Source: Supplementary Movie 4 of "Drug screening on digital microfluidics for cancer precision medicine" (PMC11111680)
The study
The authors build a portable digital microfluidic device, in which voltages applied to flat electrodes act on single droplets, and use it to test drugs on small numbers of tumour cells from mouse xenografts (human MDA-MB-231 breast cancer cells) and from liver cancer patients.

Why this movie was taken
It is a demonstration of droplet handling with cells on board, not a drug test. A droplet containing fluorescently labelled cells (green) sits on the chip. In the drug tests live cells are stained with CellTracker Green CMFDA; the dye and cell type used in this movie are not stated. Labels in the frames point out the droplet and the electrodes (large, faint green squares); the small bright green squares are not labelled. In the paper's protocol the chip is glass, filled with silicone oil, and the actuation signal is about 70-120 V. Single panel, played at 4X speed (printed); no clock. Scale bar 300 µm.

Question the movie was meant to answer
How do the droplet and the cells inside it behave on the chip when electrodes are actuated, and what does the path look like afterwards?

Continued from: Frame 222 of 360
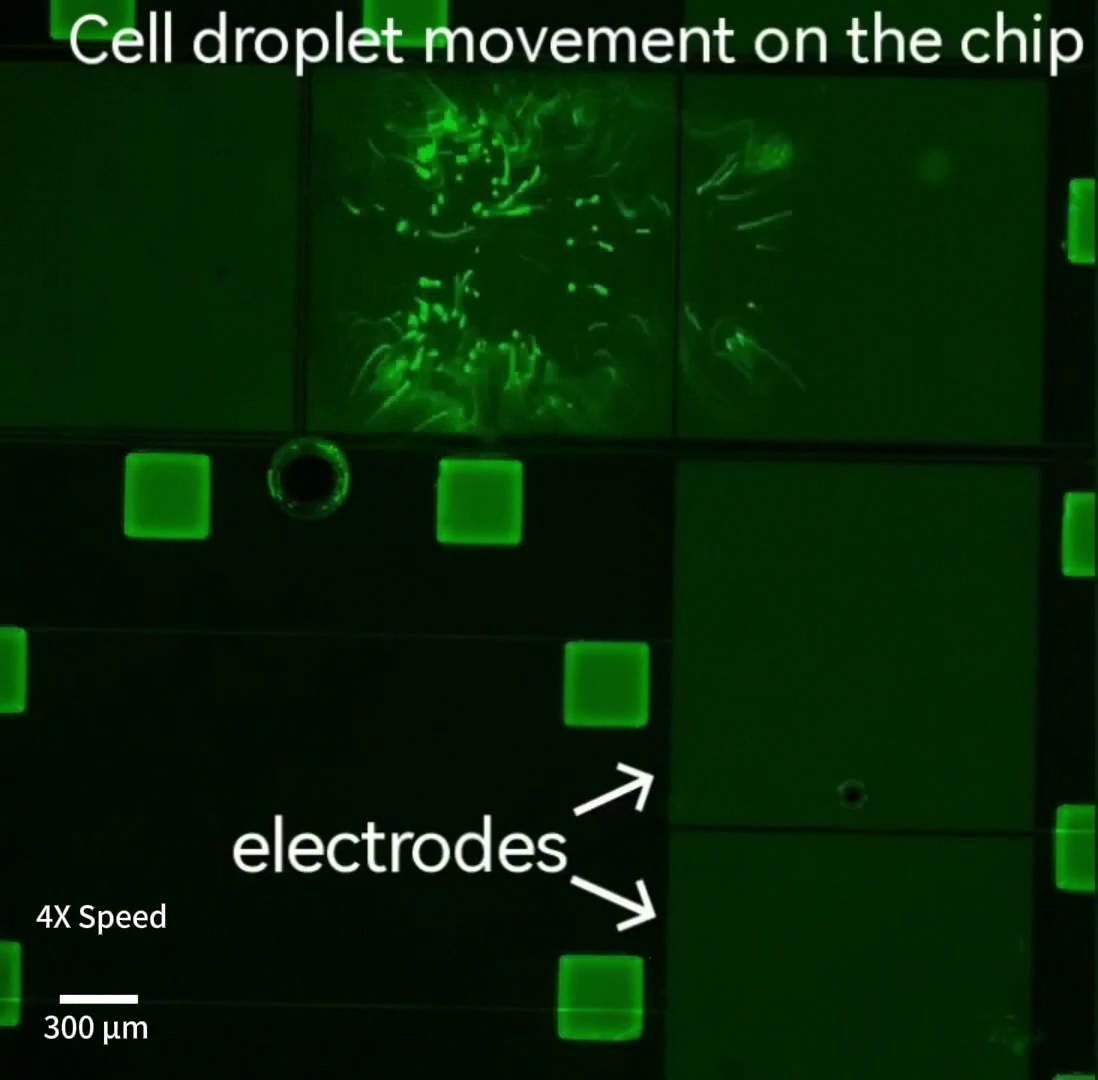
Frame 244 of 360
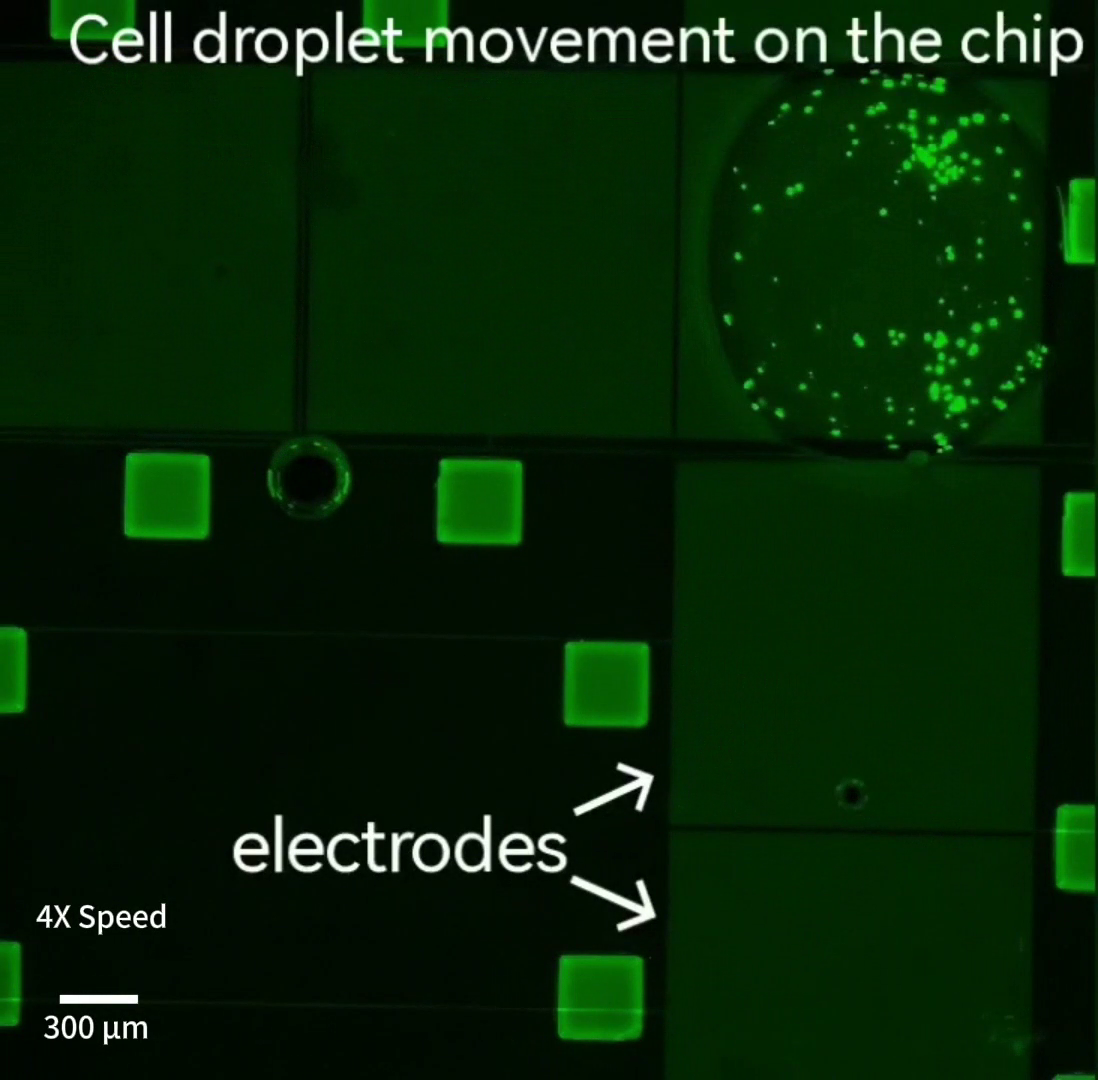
The droplet completes its return to the corner electrode, carrying its cells with it, consistent with that electrode having been actuated. The half-crossed picture is first held unchanged. The next shows looped trails up to about 350 µm across in both flanks of the middle electrode, together with cells already spread over the corner one. A compact bright patch, about 130-150 µm wide, sits on the corner electrode where the diffuse one was before, probably cells packed or circling there. The droplet therefore probably lingered partly across, with liquid still circulating, before it came over. Its speed remains unreadable.

On arrival the rim rounds up, away from the trailing edge. Interior cells are already nearly spots, while cells along the rim remain short dashes before becoming round, which favours late peripheral motion.

Dense groups that crowded the trailing flanks give way to two on the leading flanks, so the step redistributed cells within the droplet. One overlies the old haze, so whether that patch was picked up cannot be seen. The middle electrode keeps no distinct cells, only a faint dark smudge, again arguing against appreciable adhesion. The ringed body on the column electrode is now about 70 µm wide and has almost stopped growing.

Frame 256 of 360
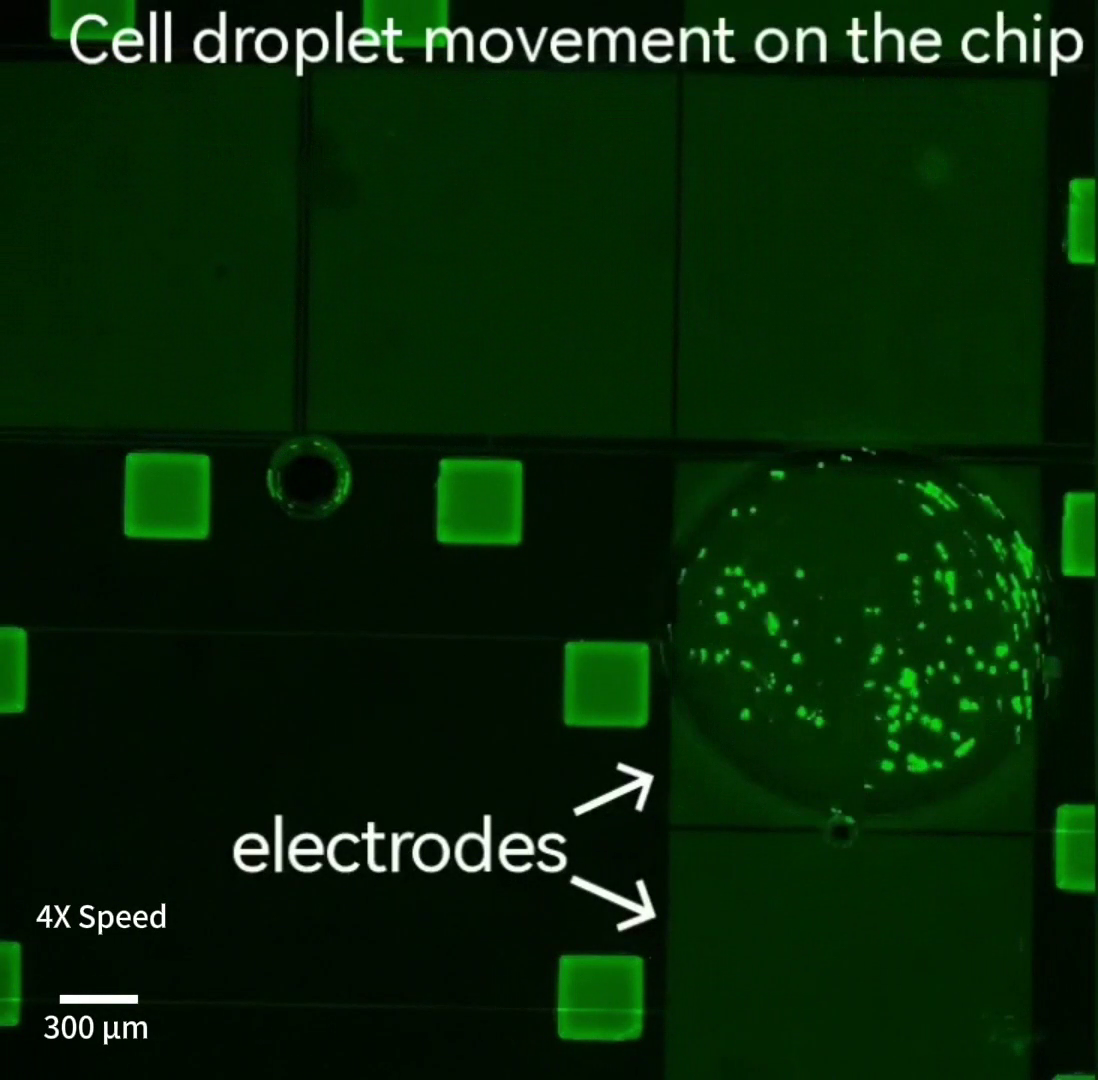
The droplet turns back down the column, carrying its cells off the corner electrode onto the one below, probably because that electrode was actuated. Old and new positions again overlap in one unchanging picture, so the crossing is not resolved. On the new electrode the cells first fan out toward the edges, then the rim rounds up. Interior cells become nearly spots, while those along the outer flank remain dashes aligned with the rim. This again suggests that recoil shears the periphery most; how long that motion lasts cannot be told from one held picture.

The vacated corner keeps no distinct cells. Its old haze remains where a dense group had lain, so the droplet did not visibly pick it up; it is probably fixed residue or lies out of focus.

The small ringed body, probably a bubble, ends about 150 µm farther ahead, beside the leading rim, probably pushed by displaced oil or the rim itself. Loose objects can therefore move while the haze stays.

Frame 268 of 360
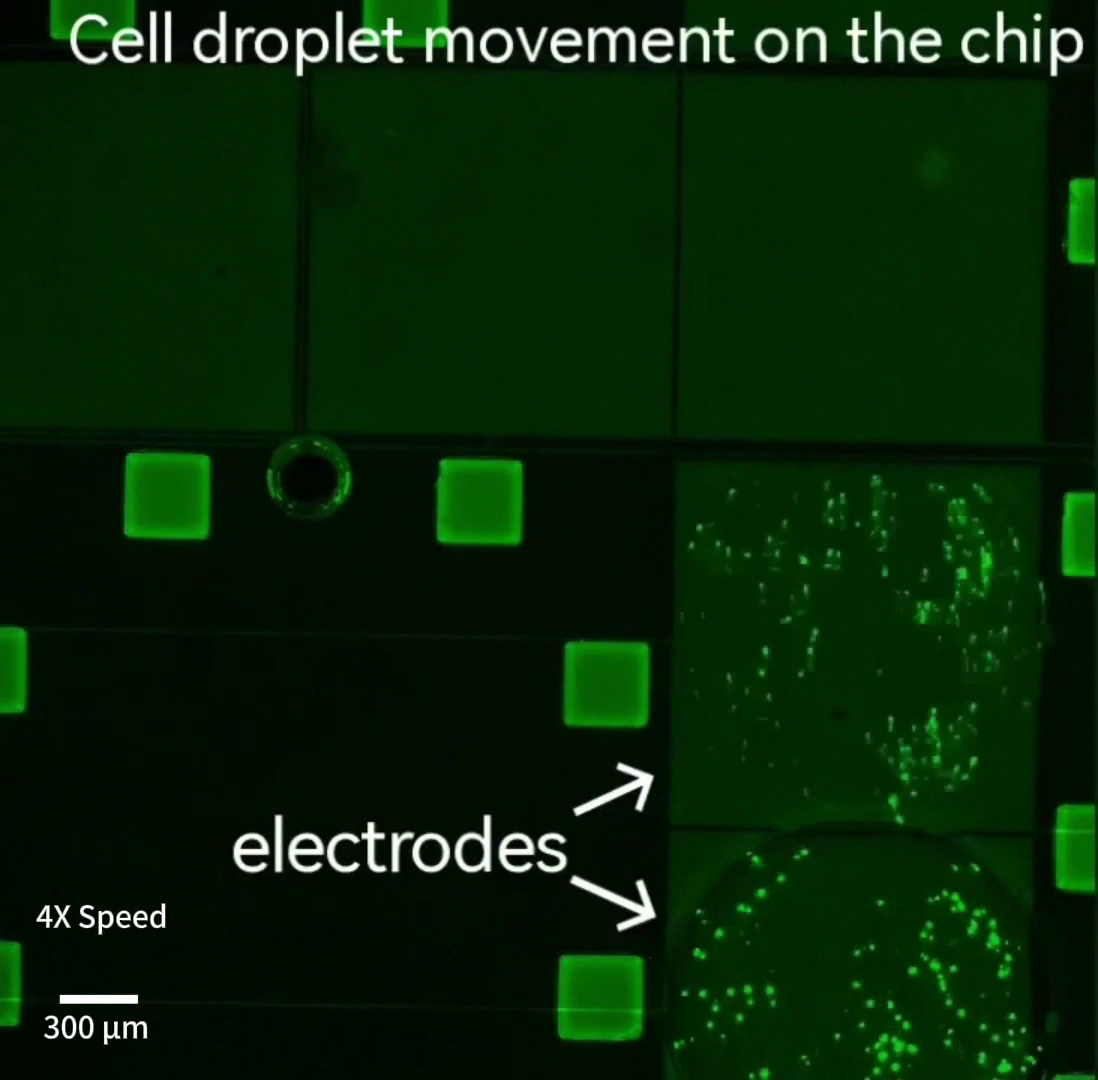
The droplet takes a second step down the column, carrying its cells onto the lowest electrode, then appears to start back up, probably as those electrodes are actuated in turn. Before leaving, the dashes along the outer flank shorten to spots, so they recorded peripheral motion that has now died away. Streaked cells on the next electrode overlap the old, intact pattern without changing, so the crossing is again hidden.

Once the overlap clears, the cells on the lowest electrode are mostly spots, lining both flanks around a sparser centre. The vacated electrode holds no distinct cells, only a small dark speck, again arguing against appreciable adhesion. A hazy particle outside the outer flank has moved along with the droplet, probably dragged by the rim or oil, while the ringed body has left view.

Finally, doubled, lengthwise-streaked cells reappear across the upper electrode, spread to its edges, while the lower pattern persists unmoved: most likely the return step recorded together with the resting position, not cells left behind.

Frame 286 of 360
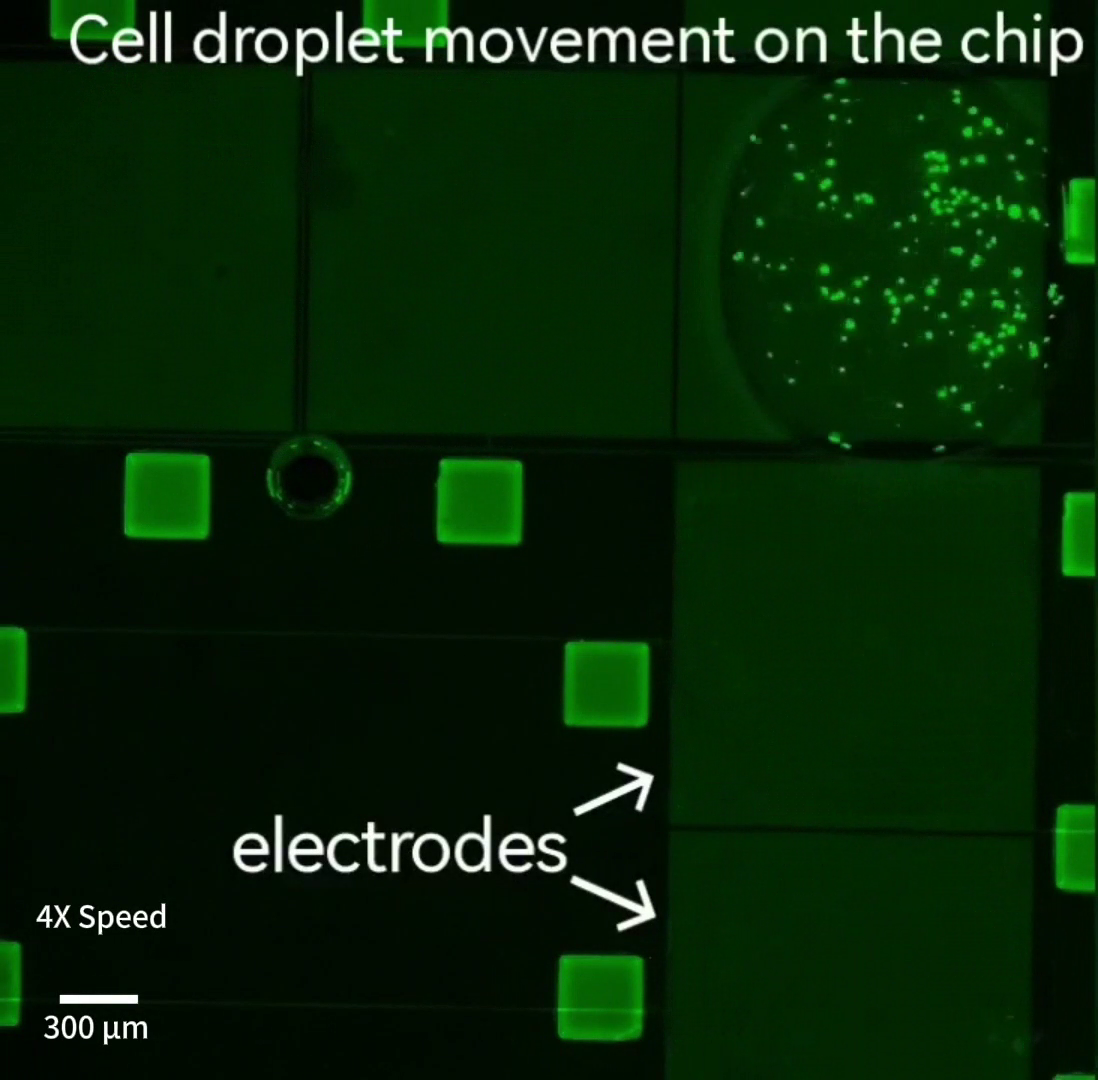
The droplet climbs back up the column in two steps, carrying its cells from the lowest electrode to the corner, probably as those electrodes are actuated in turn. The first overlap clears to leave cells only on the middle electrode, confirming that the cells seen below were blended images rather than cells left behind. There the rim is already rounded, and many cells shorten from thick dashes to spots before the next step.

On the corner electrode, cells first appear streaked mainly sideways, across the direction of travel, then become spots. This fits the liquid recoiling laterally after spreading, although blending may add to the streaks. The droplet comes to rest off-centre, its rim about 170 µm short of the inner edge and some cells beyond the outer edge. Most cells now lie in the outer half.

The vacated electrodes hold no distinct cells, only faint specks on the lowest, again arguing against appreciable adhesion. Two small cell groups sit at the trailing rim over the gap; whether they snag must be seen later.

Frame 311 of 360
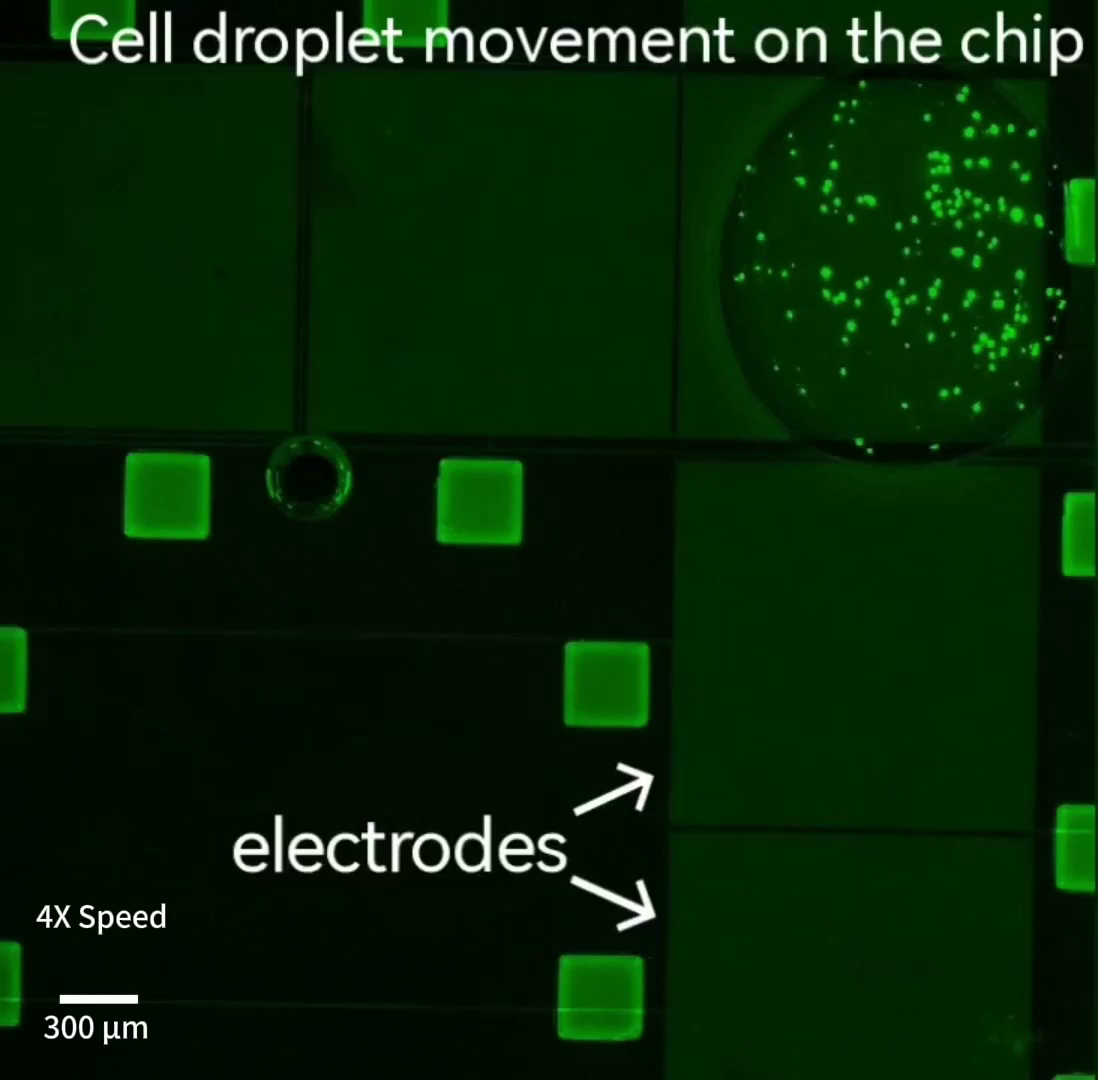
The droplet stays on the corner electrode but relaxes further in two small adjustments, so my note that it had come to rest was premature. The rim toward the column bulges roughly 35 µm over the gap, and cells just inside the flank facing the row slide about 75 µm down along it. Cells near both the top and the column-facing rim drift toward the outer edge. Interior cells hold their places, so the droplet does not rotate as a whole; the weak flow again shears mainly the periphery. Interfacial tension completing the rounding is the likely drive, although a brief re-energising cannot be excluded. The doubled rim cells seen during each shift clear to single spots, as expected of blended images.

Of the two groups at the gap, one slides about 80 µm along the rim, so it was not snagged; the other barely moves, leaving its attachment untested. The vacated electrodes still show no distinct cells, only the faint specks on the lowest one.

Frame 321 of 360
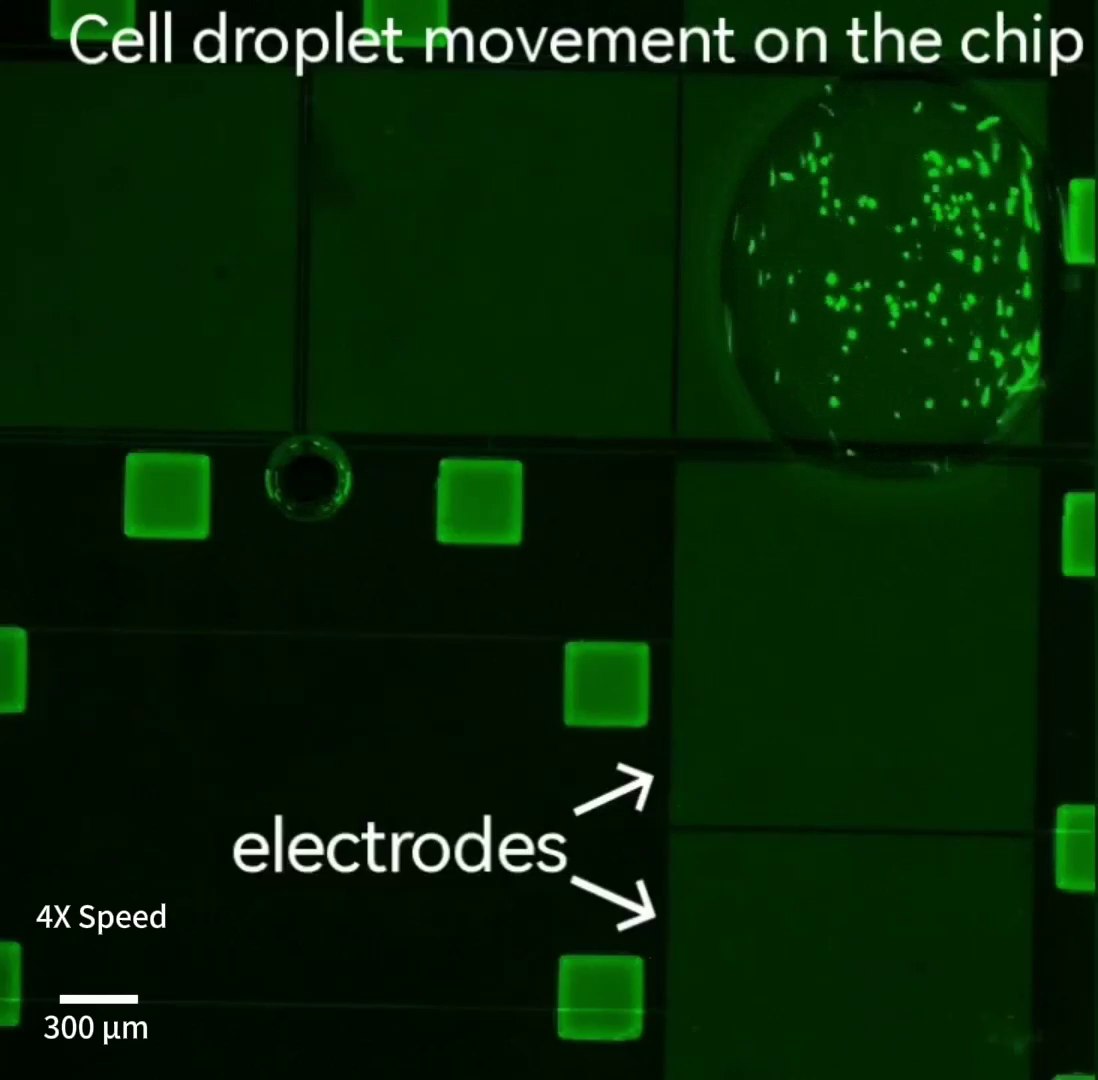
The droplet draws its overhang back onto the corner electrode, probably because that electrode is briefly re-energised. The suspension first rests with its cells fixed in place. An unchanging blend then overlays those cells with displaced, streaked ones, some fanning toward the corners and a faint streak beyond the inner rim, hinting at a short outward spread. Once it clears, nearly all the cells that lay beyond the outer edge are inside it, crowded in a line along that edge. The flank there is flattened, and the rim bulges about 70 µm farther over the gap toward the column.

Settling alone would round the droplet rather than flatten it, although the start of a step down the column cannot be excluded. Interior cells hardly move, while those along both flanks are drawn out lengthwise, so shear is again mainly peripheral. Faint streaked groups at the gap now lie displaced with the rim, including the one left untested before, which argues against snagging. The vacated electrodes still hold no distinct cells.

